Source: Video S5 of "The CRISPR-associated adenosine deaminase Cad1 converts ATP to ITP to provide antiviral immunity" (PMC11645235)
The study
The authors put a type III-A CRISPR-Cas locus carrying Cad1, a protein with a CARF domain fused to an adenosine deaminase domain, on a plasmid in Staphylococcus aureus RN4220 and test what it does during phage infection.

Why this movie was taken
It is one of a set comparing CRISPR variants. Here (if Video S5) the spacer, spc43, targets a late-expressed phage transcript (gp43); Cad1 is present and the Cas10 nuclease (HD domain) is inactivated. Phage ΦNM1γ6-GFP expresses GFP early in its lytic cycle, so green reports infected cells. Single panel: phase contrast (grey) with GFP (green), 100x objective, CellASIC ONIX microfluidic plate. Methods: BHI medium for 1 h, phage for 15 min, then BHI again for 15 h 45 min; one image every 2 min. The printed "BHI" label names the medium. No clock is visible in the supplied frames. Scale bar 5 µm.

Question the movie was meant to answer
What happens to individual cells and to the group, in growth, fluorescence and integrity, after exposure to phage?

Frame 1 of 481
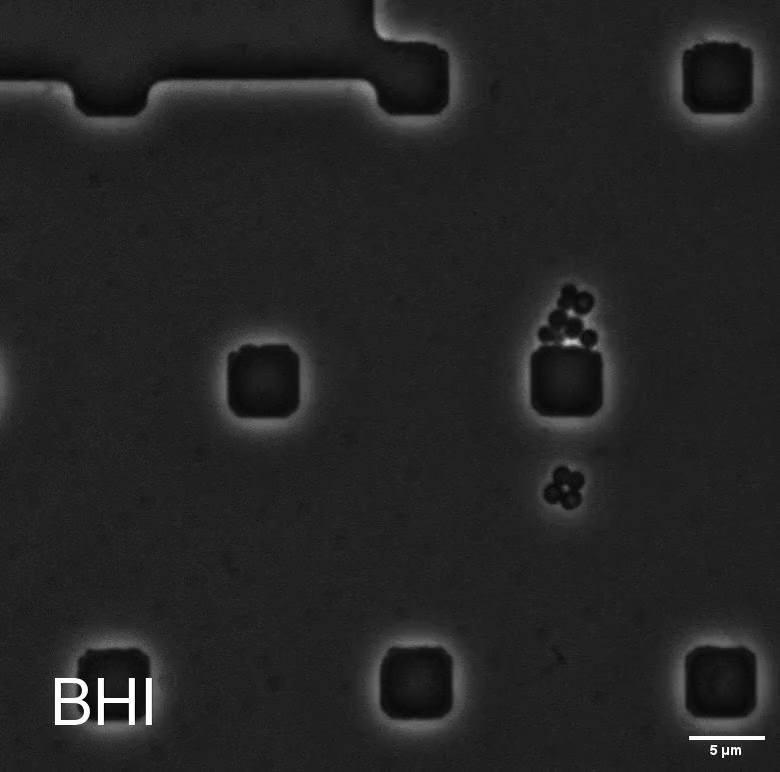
These are *Staphylococcus aureus*, round cells about 1 µm across that divide in successive planes and stay attached, so one founder becomes a cluster. Each should carry a plasmid-borne type III-A CRISPR system. When its guide RNA pairs with the phage gp43 transcript, Cas10 is expected to make cyclic oligoadenylates. From the published work, these bind Cad1's CARF domain and switch on its deaminase, which converts ATP to ITP. With Cas10's HD nuclease inactivated, DNA cutting by Cas10 is removed, so any protection should rest largely on Cad1.

The timing is the test. gp43 is transcribed late, whereas the phage makes GFP early, so an infected cell should light up before its defence can be triggered. It may then lyse and release phage, or stop growing while staying intact. Uninfected sisters may resume division if the phage fails to spread.

For now the cells are in the BHI phase, before phage. About seven or eight sit against a trap pillar and four form a compact group just below it. All are phase-dark with smooth outlines, so their envelopes appear intact, and none shows GFP, as expected without infection. A single frame cannot show whether they are growing; the coming hour in rich medium will.

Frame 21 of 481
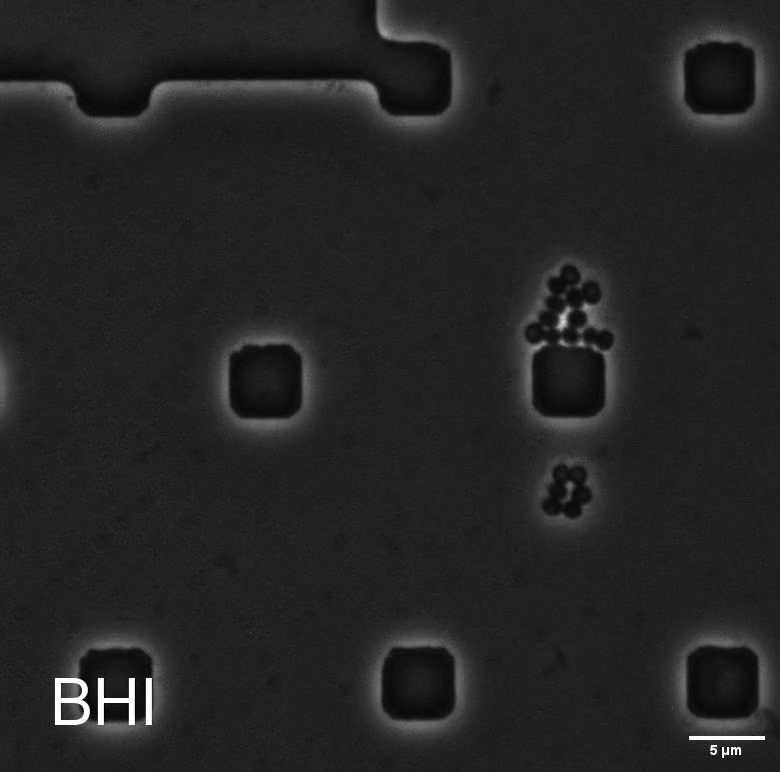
The cells are growing and dividing in BHI, so the plasmid-borne CRISPR system does not block growth before phage arrives. In about 40 minutes the cluster on the pillar goes from seven or eight cells to about twelve, and the group below it from four to six. Most of the visible splitting comes in the first 15 to 20 minutes. The lower group already has six cells by then and adds no clear new ones afterwards.

That is less than one full doubling, slower than this species usually manages in rich broth, so the cells are probably still adjusting to the chamber or are between rounds of division. Septa are hard to resolve here, so some cells may already be divided internally. Daughters stay attached at part of their walls, and the lower group opens into a ring around a small gap.

All cells remain phase-dark and GFP-negative, a clean uninfected baseline with about 20 minutes left before phage is due.

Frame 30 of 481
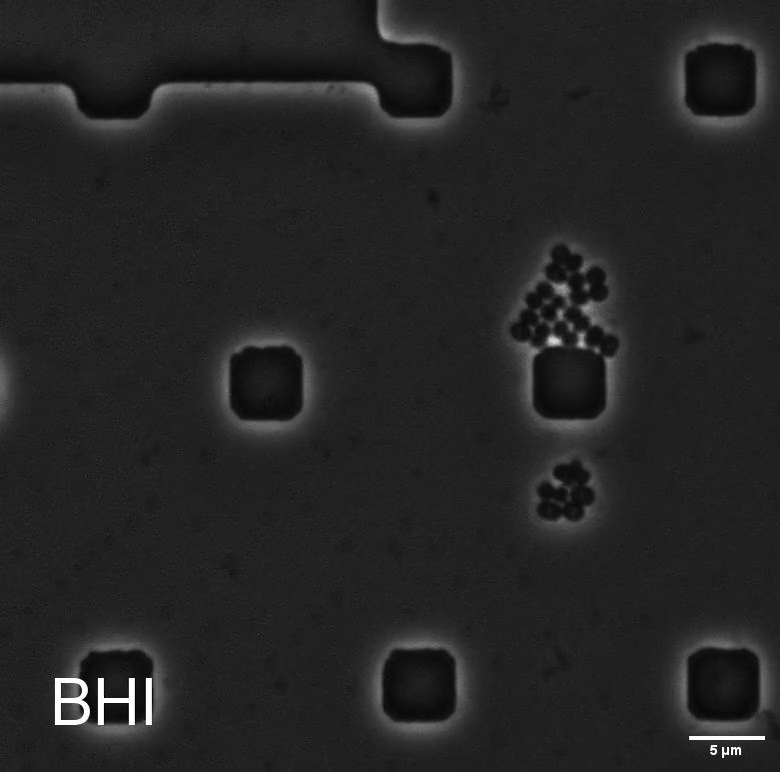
The cells go through a fast, nearly synchronous round of division, just before phage is due at about 60 minutes. In 18 minutes the pillar cluster rises from about twelve cells to about twenty, and the lower group from six to eight or nine. This favours the earlier idea that the cells were between rounds of division: those cells were probably enlarging and building septa.

For the first 6 to 8 minutes the cells mostly enlarge and shift. Most of the splitting then follows, with single cells at the cluster's edges replaced by pairs of smaller daughters. In other work, *S. aureus* daughters separate in milliseconds when the wall around the septum cracks, far too fast to resolve at 2-minute intervals.

The daughters stay attached and push the cluster outward, while the lower group closes its central gap. All remain phase-dark and GFP-negative, so phage will meet actively growing, tightly packed cells, where released phage would have only a short way to travel.

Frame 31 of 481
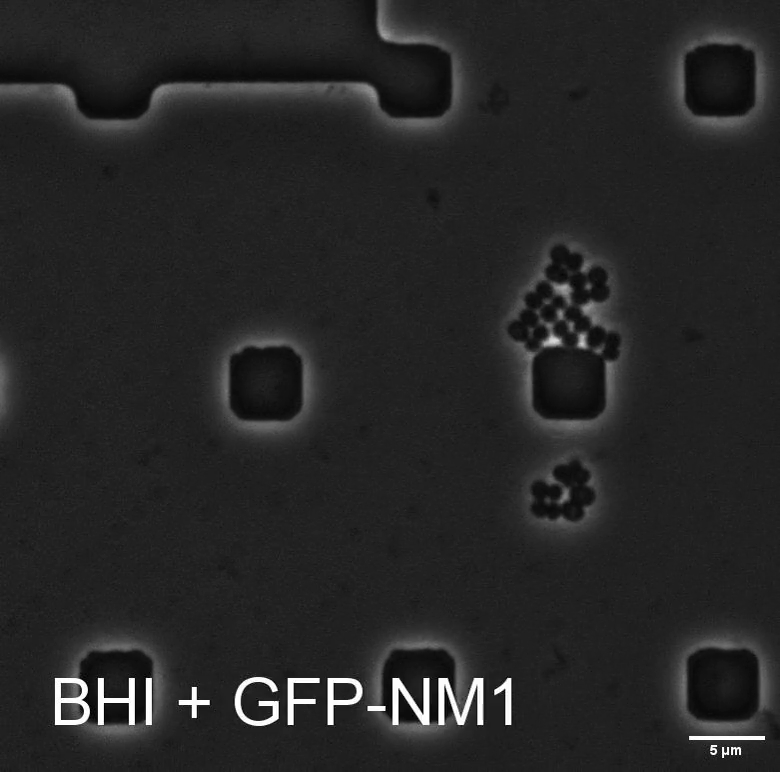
Phage ΦNM1γ6-GFP is now being supplied: the medium label changes to "BHI + GFP-NM1" at about 60 minutes, as the methods state. The cells show no response yet and are still finishing their round of division. In these 2 minutes a cell at the pillar cluster's outer edge becomes a pair of smaller daughters, and one in the lower group does the same. The lower group's left-hand cells swing outward and reopen a small central gap, probably as the new daughters snap apart and push on their neighbours.

Every cell remains phase-dark, intact and GFP-negative. That does not mean they are uninfected. Virions are too small to see here, and related staphylococcal phages attach to wall teichoic acid before injecting DNA. GFP must then be transcribed, translated and matured, so even an early gene should take many minutes to show. Cad1 should still be idle, because its trigger, the gp43 transcript, comes later in the lytic cycle.

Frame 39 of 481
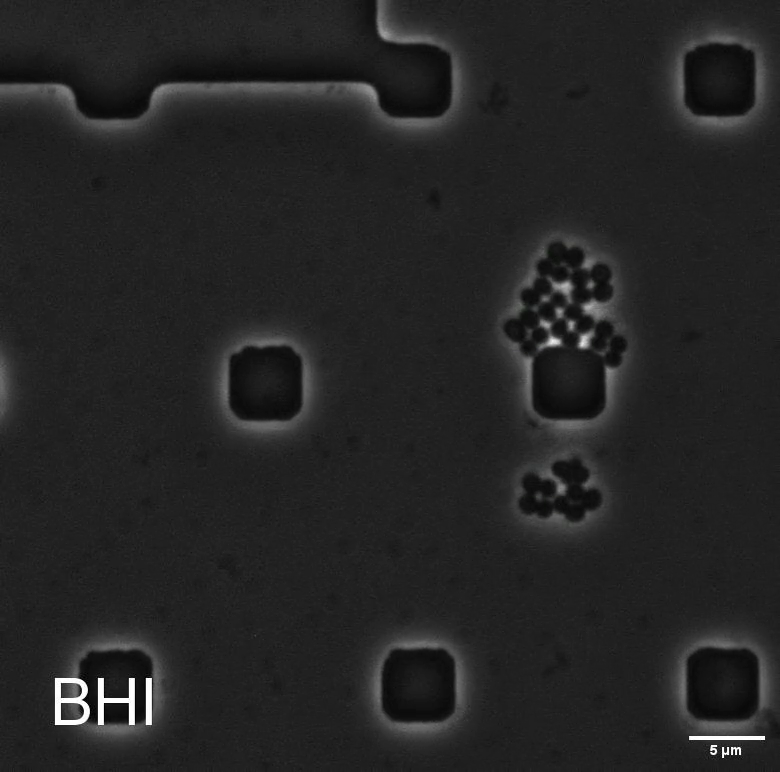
The 15-minute phage pulse ends with the cells still growing and no sign that any is infected. The medium label has returned to plain BHI at about 76 minutes, so from here infection depends on virions already bound or lingering between cells, and later on any progeny released by lysis.

The division round tails off during the pulse. The pillar cluster gains about two cells, including a pair at its lower right edge that becomes a group of four. The lower group goes from nine or ten cells to about eleven, spreading sideways within the first 6 minutes and changing little afterwards. These daughters probably come from septa built before phage arrived, so their separation says little about resistance. The cluster then loosens slightly, and a cell on its left edge looks enlarged, consistent with growth toward the next division.

Every cell stays phase-dark and GFP-negative. Infection may have begun unseen, since GFP must be made and matured, and Cad1's activity cannot be judged yet.

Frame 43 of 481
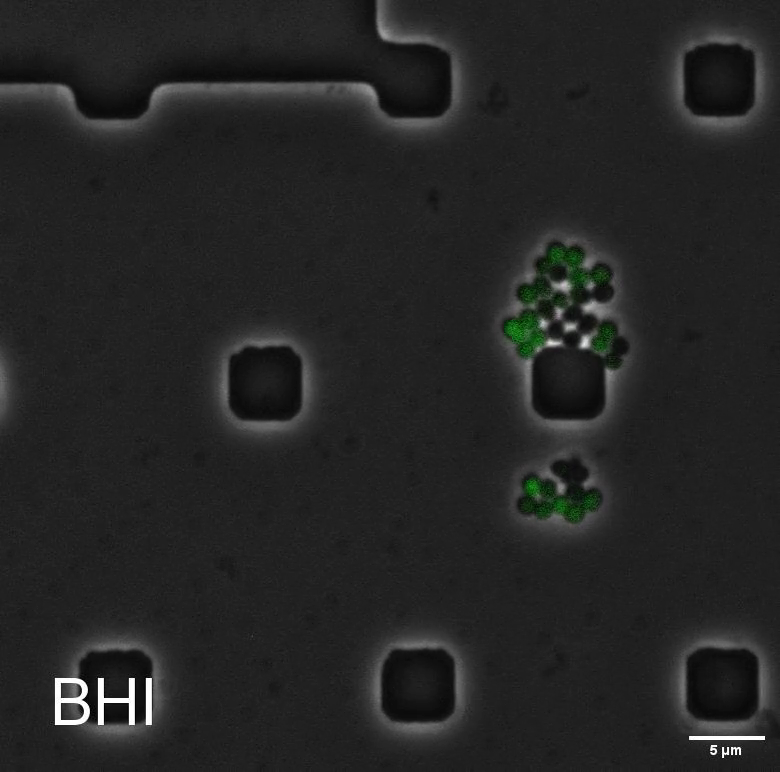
Phage early genes are now being expressed in many cells, confirming that infection had begun unseen during the pulse. GFP first appears at about 78 minutes, some 18 minutes after phage arrived, in cells at the pillar cluster's left edge and faintly in the lower group. Over the next 6 minutes these cells brighten steadily and others join them, until well over half the cells are positive. The enlarged left-edge cell noted earlier is among the first and brightest, so it was probably already infected then.

The spread in onset probably reflects when, and how many, virions entered each cell. No cell has lysed, so pulse phage is the likely source. Several central cells remain dark, perhaps shielded by neighbours, but so do some exposed cells at the top of the lower group, so shielding cannot explain everything.

GFP is expected despite immunity, because spc43 targets a later transcript. Cells stay phase-dark with no clear new divisions, but 8 minutes is too short to infer Cad1-driven arrest.

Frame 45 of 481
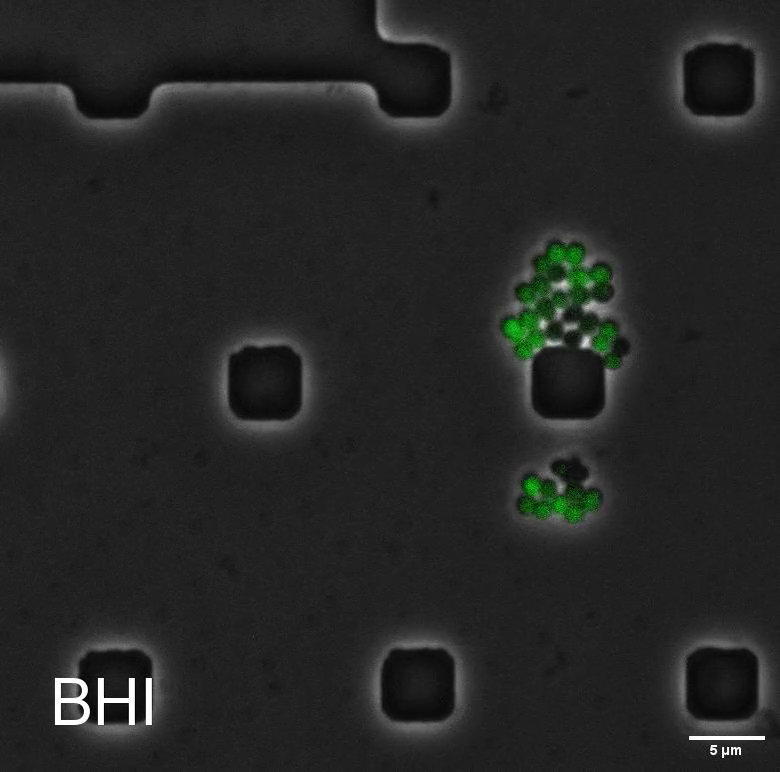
Infection is progressing without lysis. By about 88 minutes, 28 minutes after phage arrived, GFP has risen in nearly all the positive cells, and several late starters have joined them. In the middle of the pillar cluster, cells that were dark or barely lit now show clear GFP. So does the lower cell of the pair at its right edge, while its sister stays dark, which suggests sisters can be infected at different times or by different numbers of virions. With no burst cell in view, these are most likely slow-starting infections from the pulse.

The darkest cells are a few against the pillar and those at the top of the lower group; they may be uninfected or simply later.

No cell clearly divides or loses its phase-dark body. The earliest infections may now be nearing late transcription, when gp43 RNA could trigger Cad1. Rising GFP cannot rule that out, because protein already made keeps maturing after synthesis slows.

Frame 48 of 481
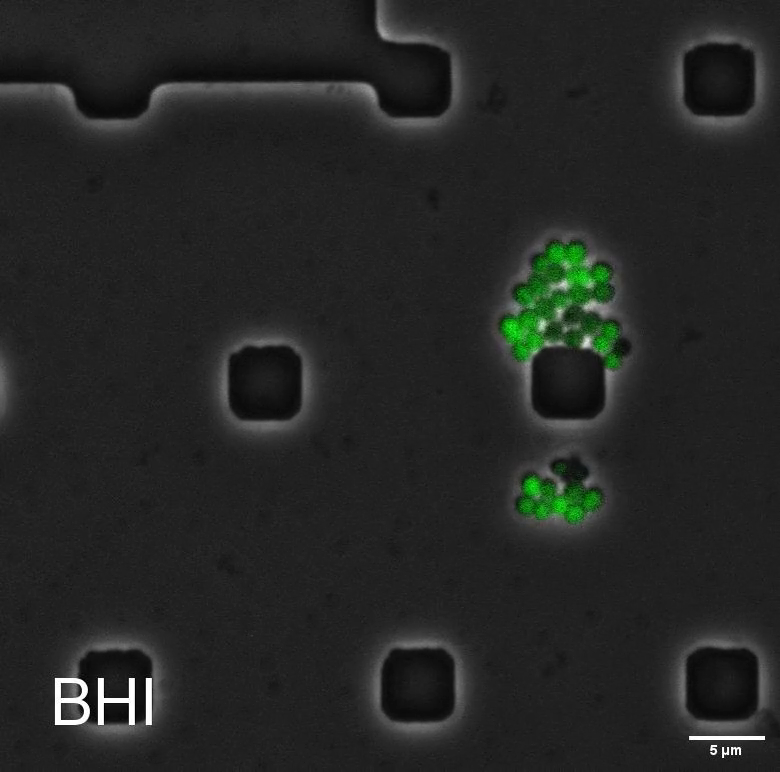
Infection has now reached nearly the whole group, and phage early-gene expression is still building. By about 94 minutes, 34 minutes after phage arrived, the cells against the pillar that were darkest at 88 minutes show weak but steadily rising GFP, as does one cell at the top of the lower group. Most of the candidates for escape were therefore simply late. Without any burst cell in view, they were probably infected from the pulse, later or by fewer virions. Only the dark sister at the pillar cluster's right edge and about two cells at the top of the lower group remain essentially GFP-negative.

With so few cells unlit, any protection must mostly play out inside infected cells, by halting phage production or delaying lysis, rather than by sparing uninfected neighbours. No cell clearly divides, and all stay intact, but this is not yet evidence for Cad1: related staphylococcal phages often need longer than this to lyse their hosts.

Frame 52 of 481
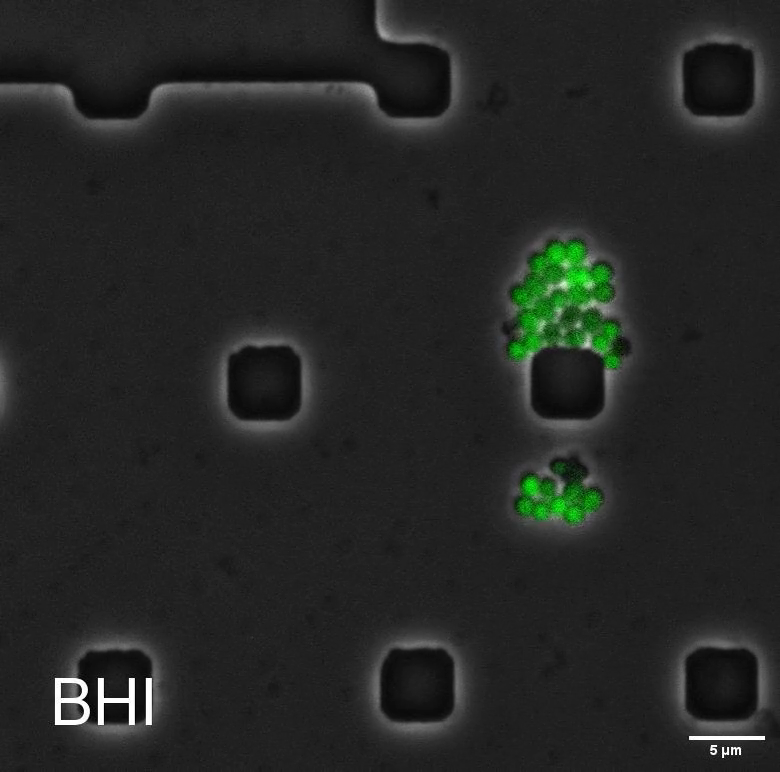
The first infected cell lyses, about 40 minutes after phage arrived. It is the bright cell on the pillar cluster's left edge, among the first to light up. It holds strong GFP until about 98 minutes, dims sharply by 100, and by 102 is a small, dark, GFP-negative remnant. Loss of fluorescence and cell body together means its envelope opened and its contents escaped, rather than the phage promoter shutting off. Phage holin and endolysin are the likely cause.

Cad1 therefore did not keep this cell intact. Its defence may have come too late, perhaps after infection by several virions, or the cell may have lost the plasmid or met an escaper phage. Lysis alone does not show how many infectious phage it released.

The other cells stay intact, including some that lit up early, and those against the pillar keep brightening. The right-edge sister and about two cells in the lower group remain nearly GFP-negative; they could now report a second wave, if one comes.

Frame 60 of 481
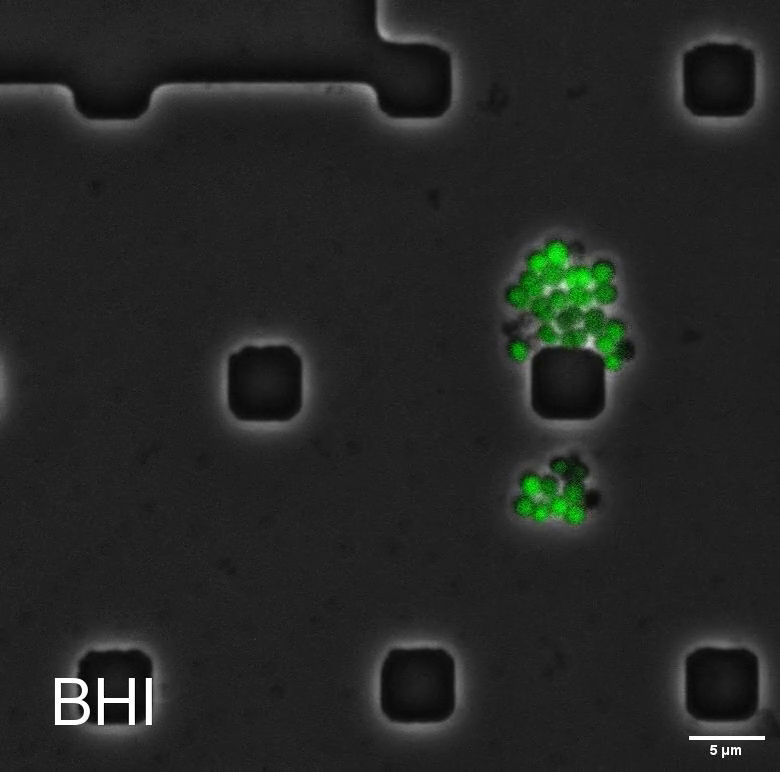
Lysis is spreading one cell at a time, while most infected cells hold. Two cells beside the first burst cell on the pillar cluster's left edge lose GFP and collapse to grey remnants, one by about 108 minutes and the other by 110, after a brief flare. After a lull, one bright cell at the cluster's top and another at the lower group's right edge go dark between 116 and 118 minutes, leaving shrunken ghosts. The abrupt loss again points to opened envelopes.

All four were already GFP-positive before the first lysis, so these are probably pulse infections finishing at different times rather than a second wave. The left-edge neighbours may be sisters infected together; damage from the first burst is a less certain alternative.

One of the two unlit cells at the top of the lower group becomes weakly GFP-positive by about 110 minutes. That is only 10 minutes after the first burst, less than the 18 minutes GFP took to appear after phage arrived, so it is probably a slow pulse infection. The right-edge sister stays dark.

Most cells remain intact about 58 minutes after phage arrived, with no clear division. That fits Cad1 restraining many infections, but slow phage development could look the same without a control.

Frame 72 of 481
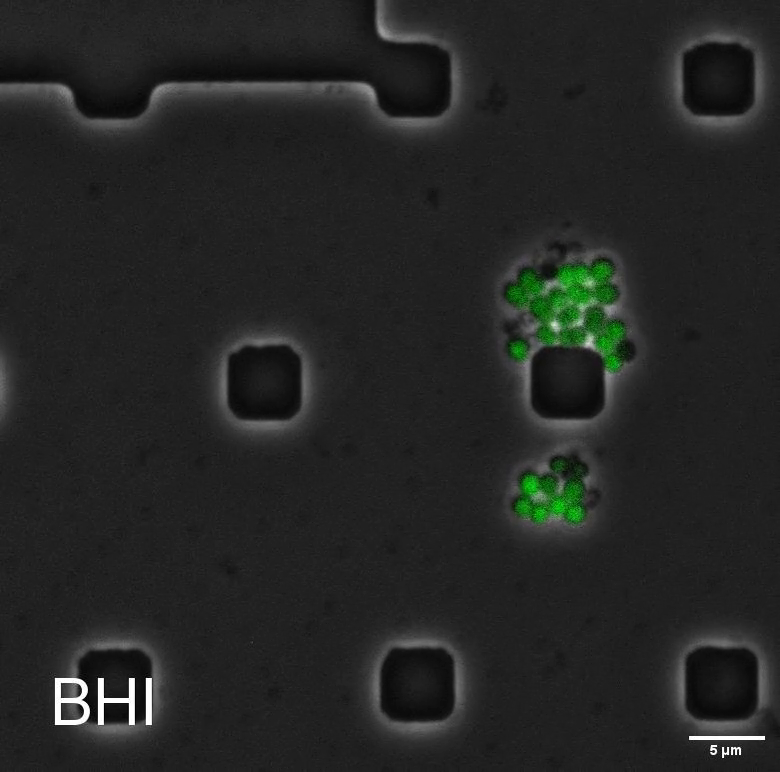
Lysis continues but slows, and most infected cells remain intact without dividing. Only two more cells burst in 24 minutes, both at the pillar cluster's top. One loses GFP and shrinks to a dark remnant by about 126 minutes; its brighter neighbour stays strongly fluorescent until about 138 and is a faint ghost by 142. The ghost at the lower group's right edge also pales, as leftover contents probably leak out.

No surviving cell clearly separates into daughters, whereas before phage a shorter interval held nearly a full division round. Growth has not stopped in every cell, though: one in the left part of the pillar cluster and one at its central right slowly enlarge. At 82 minutes after phage arrived, this fits Cad1 depleting ATP and stalling both host and phage, though incompletely, and infection alone can stop division.

The right-edge sister stays dark some 40 minutes after the first lysis, although pulse infections showed GFP within 18. That suggests little successful reinfection there: bursts may have released few infectious phage, or flow and already infected neighbours may have removed them. The sister does not divide either, so it may simply be inactive.

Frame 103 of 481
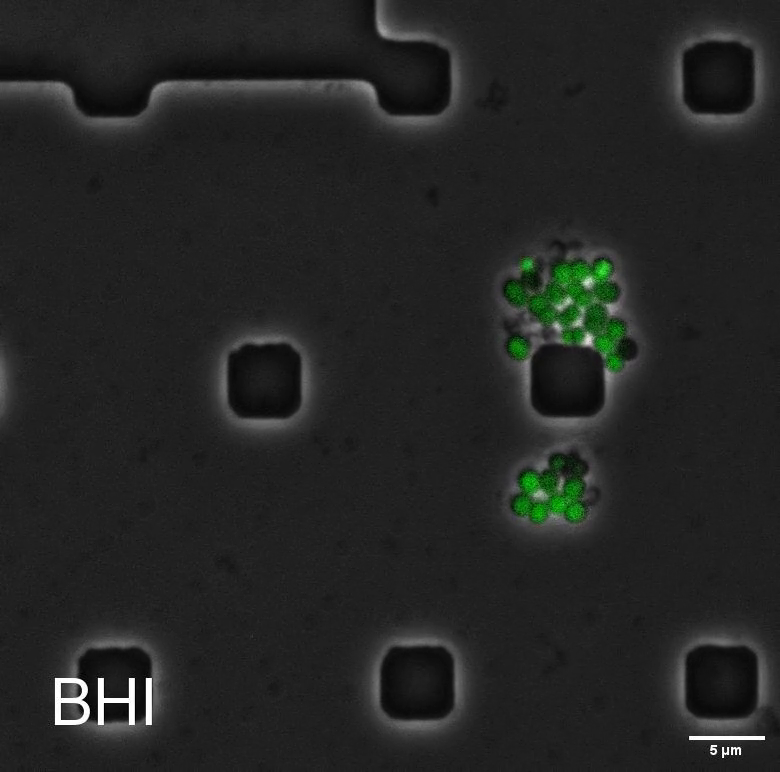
Lysis has become rare, and most infected cells are still intact 144 minutes after phage arrived. Over this hour only two more cells clearly fail, both in the pillar cluster. One beside the pillar loses all its GFP between 144 and 146 minutes, and its dark body then fades slowly to grey, as leftover contents probably leak out. The other, at the upper left, brightens at about 144, dims around 162, and by 172 is a dark body beside a small, bright GFP spot that persists. Part of its cytoplasm may have been trapped or squeezed out through a broken wall.

An upper-right cell has recently become brighter and more compact, perhaps an early sign of the same fate. As its neighbour bursts, a cell against the pillar brightens and shows two tight halves, probably contracting around a septum already in place. The stall is not a complete halt to growth: the cell at the pillar's left corner gains about a sixth in area, and cells at the central right and in the left part of the cluster also swell and lengthen. None separates into daughters.

The right-edge sister stays dark and the lower group holds steady, further weakening the case for a second wave. In another movie of this set, whose strain its file does not state, GFP-positive area has fallen by more than four fifths since 102 minutes as cells lysed; here it has fallen by about a sixth. The long persistence is therefore not simply how every infection in this chamber ends, and it fits Cad1 stalling phage development.

